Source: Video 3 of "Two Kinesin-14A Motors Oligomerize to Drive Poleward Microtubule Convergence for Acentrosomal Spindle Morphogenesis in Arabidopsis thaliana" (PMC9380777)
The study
The authors ask how plant cells, which lack centrosomes, organise the poles of their mitotic spindles. They film tagged microtubules and two Kinesin-14A motors, ATK1 and ATK5, in living Arabidopsis thaliana root cells, with and without hyperosmotic treatment (0.3 M sorbitol).

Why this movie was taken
By file order and text it is the untreated control for the sorbitol experiment; the file's own caption does not confirm this, and the next movie is the sorbitol-treated one. Root meristematic cells of a control plant express mCherry-TUB6 (a beta-tubulin) from the ATML1 promoter, so brighter signal means more microtubules. Single greyscale panel, live confocal imaging, 40x water objective; 4-day-old seedlings mounted in water. 181 frames; no clock is printed and the frame interval is not stated. A scale bar is drawn at lower right, but its length is not stated for the movie.

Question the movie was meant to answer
How are microtubules arranged in a root cell as it divides without osmotic stress, what shape does the spindle take, and how long does division last?

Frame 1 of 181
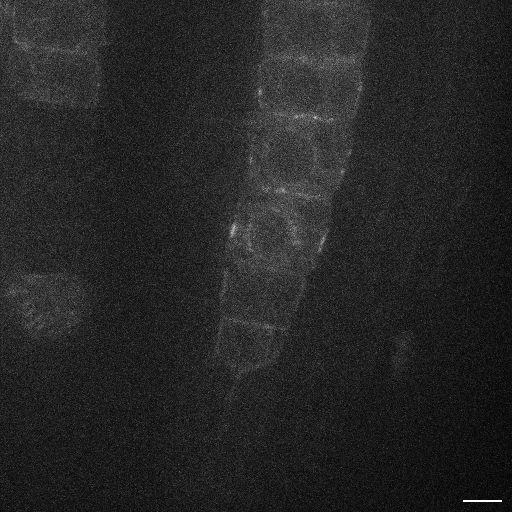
This file of root meristem cells, probably epidermal given the ATML1 promoter, divides crosswise to add cells along the root axis. mCherry-TUB6 is incorporated into their microtubules, so its signal reports where polymer is concentrated over a haze of free tubulin. Plant cells have no centrosomes. In other work, microtubules nucleate at the cortex, around the nucleus and from existing microtubules, and motors such as Kinesin-14s help gather their minus ends into spindle poles. Before mitosis, cortical microtubules narrow into a preprophase band that marks the future division site; after the spindle separates the chromosomes, a phragmoplast builds the new wall. This movie, probably the untreated control, should show the spindle's shape and the order of these stages without osmotic stress.

One cell is already preparing to divide, probably in late G2 or early prophase. Its preprophase band, cut in cross-section, gives two bright patches on opposite side walls at the level of the nucleus, while the rest of its cortex is dim. Microtubules also line the dark nucleus, most strongly along its flanks, with no focused poles yet. The neighbours look largely interphase, with weaker signal along their edges, although the cell above also has a faint perinuclear ring.

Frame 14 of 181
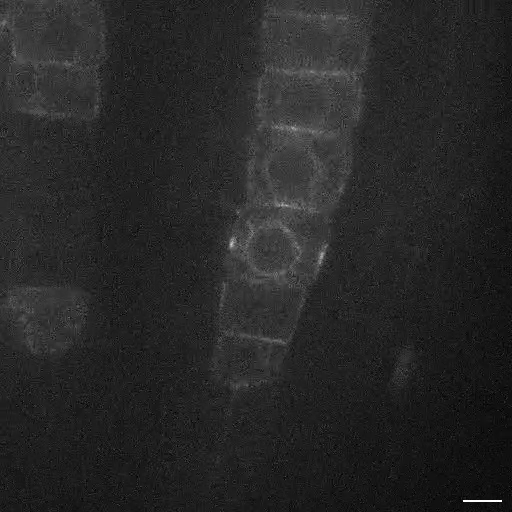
The preprophase cell is building up microtubules around its nucleus while keeping its division site marked. The perinuclear array, strongest along the flanks before, now forms a nearly closed ring, becoming clearest toward the end of the interval. The probable cause is nucleation at the nuclear envelope plus capture of microtubules released from the cortex, though a small focus change could also complete the ring. Tubulin signal inside the ring stays low, so the envelope is probably still intact.

Both preprophase-band patches persist beside the nucleus, so the band has not been dismantled. A few faint strands lie between nucleus and cortex; in other plant cells such bridging microtubules help position the nucleus. The ring has no clear polar caps yet, so the two-sided organisation of a prospindle is not established.

The cell above also shows a clearer perinuclear ring but no comparable band, so it may be earlier in G2. The whole file shifts slightly tipward together, consistent with root growth or drift rather than division.

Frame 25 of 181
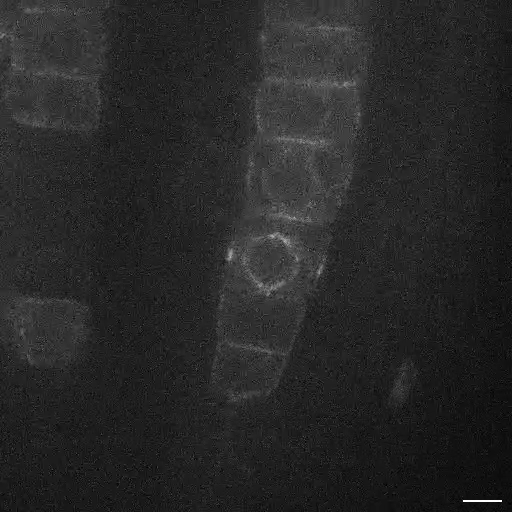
The preprophase cell is now turning its perinuclear ring into a bipolar prospindle. MT signal stays fairly even around the nucleus at first, then gathers at the two ends facing the cross walls. By the end of the interval the array is drawn into a lemon shape, with bright peaks at both ends and weaker flanks. This reverses the earlier pattern, in which the flanks were strongest. The new axis runs along the cell file, roughly perpendicular to the plane of the preprophase band.

The nuclear interior still excludes tubulin, so polarity is probably set before envelope breakdown. Without centrosomes, the caps probably grow by local nucleation while minus-end-directed motors such as Kinesin-14s gather minus ends; no motor is labelled here.

Both band patches remain, but one has faded, which may be early band disassembly or a slight focus change. The cell above shows a ring that fades in and out, with no clear progress toward mitosis.

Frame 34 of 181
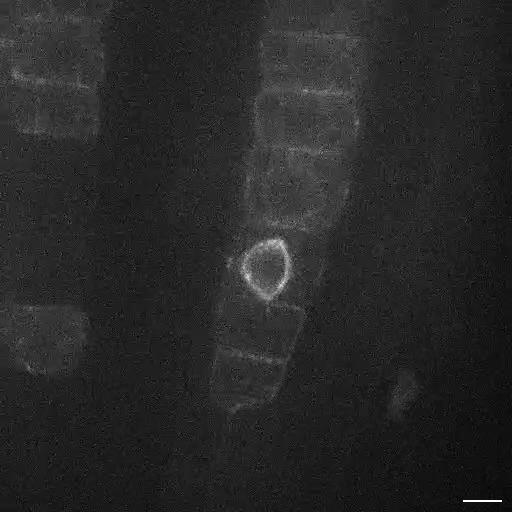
The prophase cell is dismantling its preprophase band while it strengthens the prospindle. Both band patches are still distinct in the first part of the interval, so the earlier fading was probably flicker or focus. They then weaken, and by the end only faint traces remain. Over the same late steps the perinuclear array brightens sharply and narrows across the file with little change in length, becoming a tapered shell. Its tipward pole is pointed and the opposite one blunter. The flanks are now nearly as bright as the ends, so microtubules line the whole shell rather than mainly its caps.

Tubulin freed from the band probably feeds this growth, along with more nucleation near the nucleus, although the movie cannot trace subunits. Crosslinking and minus-end-directed motors may help draw the shell in. In other plant cells, band loss comes close to envelope breakdown. Here the interior remains dark, with no microtubules crossing it, so breakdown looks imminent but is not shown.

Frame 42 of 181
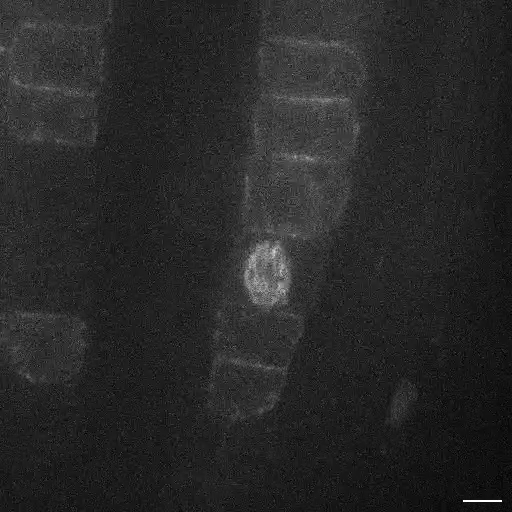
The prophase nucleus has probably broken down its envelope, and the cell is entering prometaphase. The shell first thickens at the end nearest the upper cell and along one flank. Tubulin signal then rises throughout the formerly dark interior, reaching the opposite flank last, until by the end coarse strands run through it, mostly along the file axis. Loss of the envelope would let tubulin and growing microtubules in among the condensed chromosomes. The irregular dark gaps between strands are probably chromosomes, which are unlabelled here. A focal plane grazing the shell's surface could also fill the interior, but the array keeps nearly the same length and width while it fills, which favours real invasion.

The prospindle's pointed tipward end has become blunt, leaving a barrel with broad, unfocused poles. Prophase polarity therefore gives the spindle its axis, but the poles are being reorganised as microtubules probably begin to capture kinetochores. The last preprophase-band traces have vanished, so the division site is no longer marked by visible microtubules; in other plant cells, cortical proteins retain that position.

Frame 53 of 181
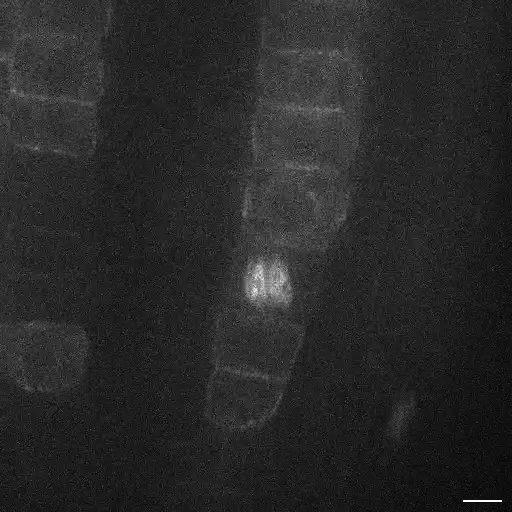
The cell is remodelling its prometaphase array into a compact, bipolar spindle, probably nearing metaphase. The array shortens along the file by roughly a third, mostly in the first two-thirds of the interval, while its width changes little. Both poles draw away from their cross walls, so this is contraction rather than drift. Its tangled strands resolve into coarse, nearly parallel fibres along the axis, and by the end two thick bundles flank a dim lengthwise gap. This supports envelope breakdown. The bundles are probably kinetochore fibres gathered with bridging microtubules; depolymerisation near the poles and inward sliding by minus-end-directed motors could shorten them.

The poles remain broad and flat, as expected without centrosomes. No clear dark band crosses the equator, so chromosome alignment is not established.

The cell above keeps a side-wall patch at nuclear level, with weaker signal opposite; this may be an early, broad preprophase band, which would place it nearer mitosis than earlier notes suggested.

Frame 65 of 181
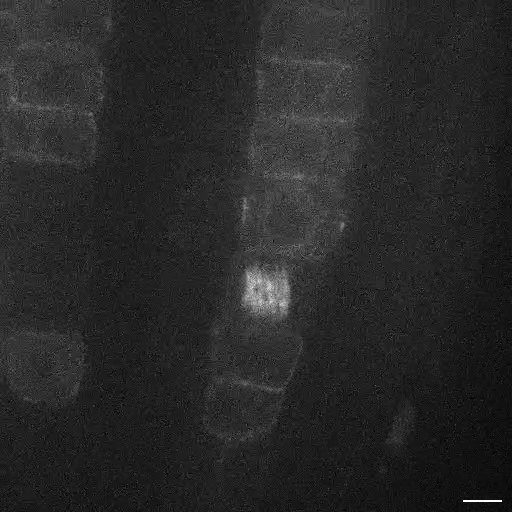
The dividing cell is holding a compact, steady spindle, consistent with late prometaphase or metaphase. The contraction has stopped: the spindle keeps nearly the same length and width while the whole file drifts tipward. The lengthwise gap between the two thick bundles fills in early, leaving several parallel fibres across a squared-off barrel. Fibres are probably still being rearranged by microtubule turnover and sliding, though rotation or focus may also contribute. The poles stay broad and flat, so fibre ends are not gathered to a point. Small dark gaps among the fibres may be chromosomes, but no continuous dark plate or separating halves appear, so neither full alignment nor anaphase is shown.

The cell above now has opposite side-wall patches flanking a clearer perinuclear ring. One patch tightens and the other becomes compact late on, supporting a narrowing preprophase band and late G2. This revises the earlier view that this cell was not clearly progressing.

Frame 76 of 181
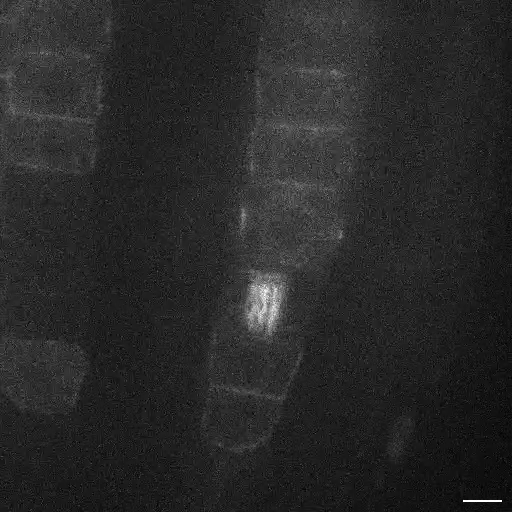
The cell has probably entered anaphase: its spindle suddenly elongates and slims, then begins to move its microtubules from the poles to the equator. Within about six frames early in the interval it grows by roughly two-fifths along the file and narrows by about a fifth, ending the long steady state. The brightest zones of the two halves move apart, so the equator becomes dimmer than the outer parts, although fine bundles still cross it around lengthwise gaps. Chromatids are unlabelled, but half-spindles drawing apart fit chromatid separation; the steady barrel was then probably late prometaphase and metaphase. Outward sliding of antiparallel microtubules, in other work driven by kinesin-5, may lengthen the array, with new polymer filling it.

In the last few frames the pattern reverses. The outer ends dim, the shootward one keeping a faint broad fringe, while the equator brightens by over a third. Kinetochore fibres are probably shortening as midzone microtubules build up. Tilt could add to the apparent lengthening but would not explain this redistribution. The tipward end tapers somewhat, so the poles remain uneven.

The cell above keeps both preprophase-band patches and a faint perinuclear ring, and has not visibly advanced.

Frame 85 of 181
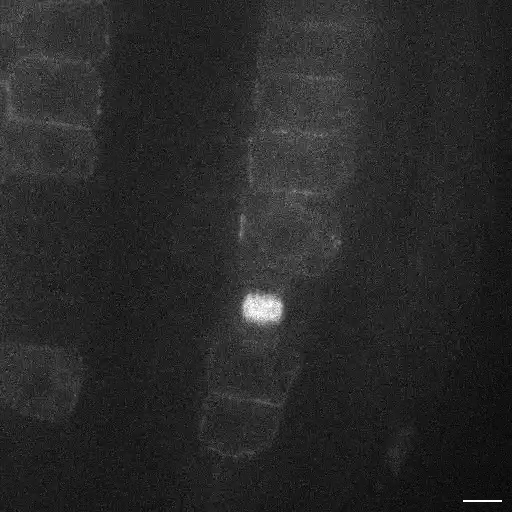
The cell is completing anaphase and has begun building a phragmoplast, the array that will guide vesicles to the new cell plate. The outer, pole-facing fibres disappear within a few frames, leaving faint fringes at the two ends that then vanish, while microtubules between the poles thicken and brighten into a compact block. In other plant cells, kinetochore fibres depolymerise as they take the chromatids poleward [PMC5371999]; the antiparallel midzone microtubules left behind are probably bundled and added to, partly from released tubulin. By the end the block is less than half the long spindle's length and about 40% wider than it is long, and its width has started to grow, so the array is beginning to expand sideways. Spindle collapse could also shorten it, but the brightening and widening favour a phragmoplast.

Chromatid separation is inferred, since chromosomes are unlabelled, and no dark midline or cell plate is resolved. The long spindle lasts only briefly before this change, as expected of an anaphase form rather than a stable metaphase one.

The cell above keeps its preprophase band, with one patch looser, and its faint perinuclear outline persists.

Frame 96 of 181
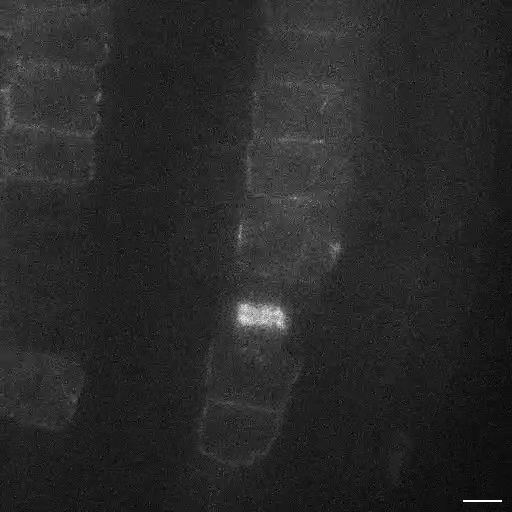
The dividing cell is expanding a young phragmoplast outward across the file, which confirms the earlier reading over spindle collapse. The microtubule block widens by roughly a quarter, mostly in the first two-thirds of the interval and then little more, while it shortens by about a fifth along the file axis. In other plant cells, phragmoplasts widen as new microtubules nucleate at the outer edge and older ones shrink where the cell plate has formed; shortening probably reflects trimming of the ends that face the daughter nuclei.

mCherry-TUB6 remains strong through the centre, so the array is still a solid disc in section. A slight central thinning late on may be the start of its opening into a ring, but is close to the noise. No dark midline is resolved, so cell plate assembly remains inferred, and a gap to the side walls probably remains.

The cell above keeps both preprophase-band patches, and neither its band nor its nucleus visibly advances toward mitosis.

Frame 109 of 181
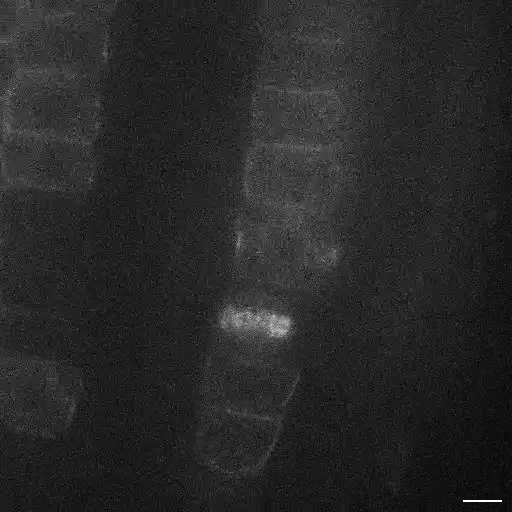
The dividing cell is pushing its phragmoplast outward toward the side walls, so the slowdown in the last note was temporary. The array widens by about a third, faster in the first half of the interval, while its length along the file barely changes. Growth is lopsided: the edge beneath the upper cell's thin, straight band patch keeps advancing and seems to near its wall, whereas the opposite edge stalls early, still bright and probably short of its wall. Uneven nucleation or an off-centre start could produce this; tilt may add to it.

mCherry-TUB6 dims across most of the disc and least at the stalled edge, suggesting that polymer is being lost from older regions or spread over a wider array. Defocus or bleaching could contribute. The centre is not empty, so a ring is not established, and no cell plate is resolved.

The cell above keeps its band; one patch becomes more diffuse, perhaps through focus, and mitosis has not visibly begun.

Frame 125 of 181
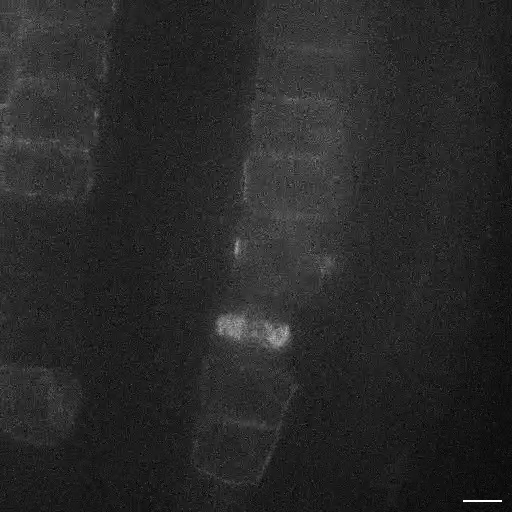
The phragmoplast is opening from a solid disc into a ring, the usual change once its central microtubules are no longer needed. mCherry-TUB6 falls in the middle of the array, subtly at first and clearly by the end, leaving two bright lobes joined by a weak bridge. The lobe under the upper cell's straight band patch holds its brightness while the previously stalled edge dims slightly, so the two now nearly match; with one lobe undimmed, general bleaching or defocus is unlikely to explain the central loss. Microtubules probably depolymerise where vesicles have fused into cell plate, while nucleation and released tubulin sustain the rim. The plate itself is unlabelled and unresolved.

Outward growth has nearly stopped: the array gains only a few percent in width and keeps its length along the file. It is therefore reorganising more than expanding, and the movie does not show whether either edge has reached its wall.

In the cell above, the straight band patch becomes shorter and brighter, suggesting continued narrowing of the preprophase band. The opposite patch stays diffuse and faint, and no spindle forms.

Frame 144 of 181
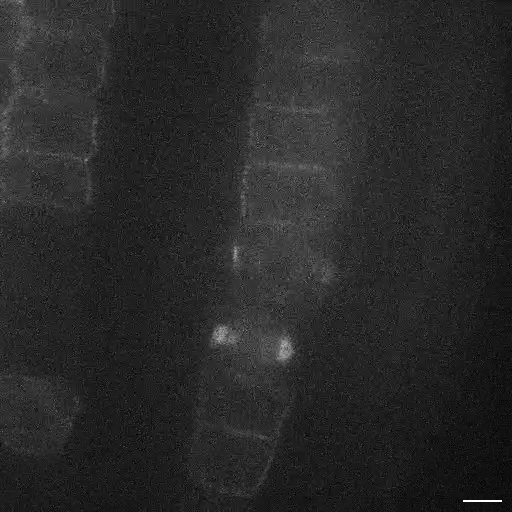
The dividing cell has cleared microtubules from the middle of its phragmoplast, leaving a ring that appears in section as two separate lobes. The weak bridge fades steadily and lies near the surrounding haze by about three-quarters of the way through the interval. The lobes thin from their inner sides, unevenly: the one below the upper cell's straight band patch keeps a dim inner tail, while the opposite one becomes compact. Older microtubules probably depolymerise behind the advancing rim as the cell plate matures, and new nucleation keeps the rim bright.

Outward growth has resumed slowly, with the outer span widening by about a tenth, so the earlier near-stop was not its end. The lobe below the straight patch now lies close to the line of the side wall, but attachment is not shown, and the plate remains unresolved.

The cell above still holds its preprophase band, compact on one side and diffuse on the other, without entering mitosis.

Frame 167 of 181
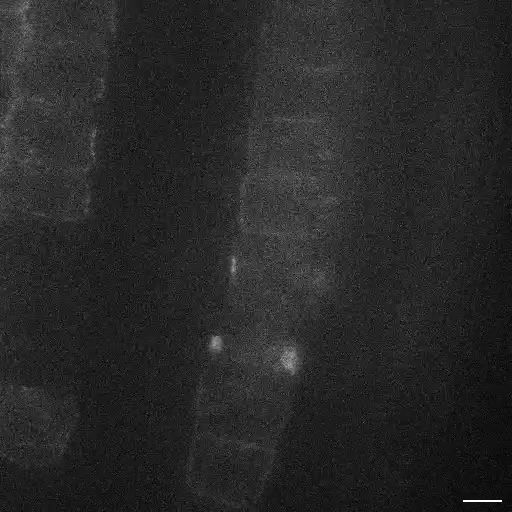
The phragmoplast is in its last, rim-only phase, and one side has probably reached the parental wall. Below the upper cell's straight band patch, the lobe first loses its dim inner tail, then contracts into a small compact spot whose outer edge lies on the line of the side wall. The lobe centres move apart by about 15%, mostly in the first half of the interval, while the outer span gains less than a tenth. Much of this separation therefore reflects microtubule loss from the inner side, with nucleation probably limited to the leading edge.

The opposite lobe stays larger and later becomes broader and less sharp. It may still be advancing or curving around the cell's edge, though defocus is possible because the upper cell's band patch on that side also fades. Wall fusion and the cell plate remain unseen, and with both lobes still present, cytokinesis is not shown to be complete.

The upper cell keeps its sharp straight band patch and forms no spindle.

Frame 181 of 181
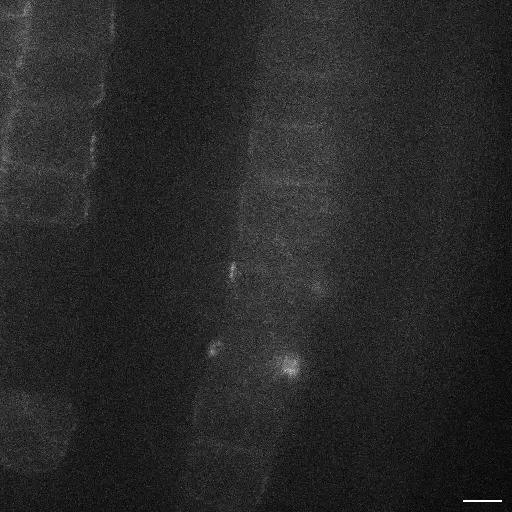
The phragmoplast has stopped widening and is now being dismantled first on the side where it probably reached the parental wall. Below the upper cell's straight band patch, the lobe keeps its brightness initially, then dims over the second half of the interval, ending as a small, ragged remnant at the side wall. Its microtubules are probably depolymerising without replacement once the plate meets the wall; the upper cell's straight band patch on the same side stays bright, which argues against simple loss of focus. The opposite lobe stays broad and bright and barely moves outward, so shutdown is local rather than simultaneous around the rim. In other Arabidopsis root cells, cell plates also attach on one side first, with phragmoplast remaining at the unattached part [PMC10355833]. Cytokinesis is therefore still unfinished when the movie ends, which gives only a minimum duration: the phragmoplast phase alone fills roughly the last half of the movie, longer than the spindle phase.

The upper cell's second band patch stays faint, with no lasting recovery. This cell holds its preprophase band to the end without forming a spindle.

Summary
The dividing root cell organises its microtubules without centrosomes by reusing them in successive arrays. Times are frame numbers because the interval is unknown. At frame 1 a preprophase band marks the division site and microtubules line the nucleus. By frame 25 the perinuclear array has gathered into two caps along the file axis. By frame 34 the band is nearly gone and the prospindle is brighter. By frame 42 microtubules run through the nuclear region, so the envelope has probably broken down. The spindle shortens by about a third by frame 53 and holds steady to frame 66. It then elongates by about two-fifths and slims by frame 72 as its halves draw apart, probably anaphase, inferred because chromosomes are unlabelled. Between frames 75 and 85 pole-facing fibres vanish and a phragmoplast forms at the equator. This widens, opens centrally by frame 125, and is two separate lobes by frame 144, as microtubules probably depolymerise behind its advancing rim. At frame 181 one lobe is nearly gone and the other persists.

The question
The movie answers this partly. Arrangement is clear: preprophase band with perinuclear array (frames 1–25), bipolar prospindle (25–34), spindle (42–76), then phragmoplast (from about 78). Spindle shape is fairly clear: a broad barrel at frame 42, compact and squared-off by 50–66, then long and slim in probable anaphase, with one broad pole and one partly tapered. Its poles never focus to points. Duration is not answered in minutes. From probable envelope breakdown (37–42) to probable anaphase onset (66–70) takes about 25–35 frames; the phragmoplast then lasts about 100, still unfinished. In the study's ATK1-GFP movie, which prints a clock, breakdown to anaphase elongation takes roughly 7–8 minutes; a similar pace here would mean about 15–20 s per frame, but that is a guess. One cell cannot establish what is typical, and untreated status is inferred from file order.

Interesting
The pointed prophase pole becomes blunt around envelope breakdown (frames 34–42), and the spindle then shortens by about a third before metaphase. Pole focusing may be lost as kinetochores join and motor forces shift. I am fairly sure of the shape change, less of the cause; the ATK1-GFP movie shows a similar shortening. Three-dimensional imaging with kinetochore and envelope markers, in wild type and *atk* mutants, would test it.

The phragmoplast grows unevenly, and one side probably reaches the wall and dismantles first (frames 109–181). Shutdown may be triggered locally by plate attachment, which is known to start on one side in Arabidopsis root cells [PMC10355833]. I am fairly sure of the asymmetry but unsure of the trigger. Image stacks with a cell-plate marker would show whether attachment precedes loss.

The upper cell keeps band patches on both sides from about frame 50 to the end without forming a spindle, while its neighbour passes from spindle to late cytokinesis. It may be waiting in G2, be naturally slow, or be slowed by imaging. I am confident about persistence only. Cell-cycle reporters and lower light doses would separate these.

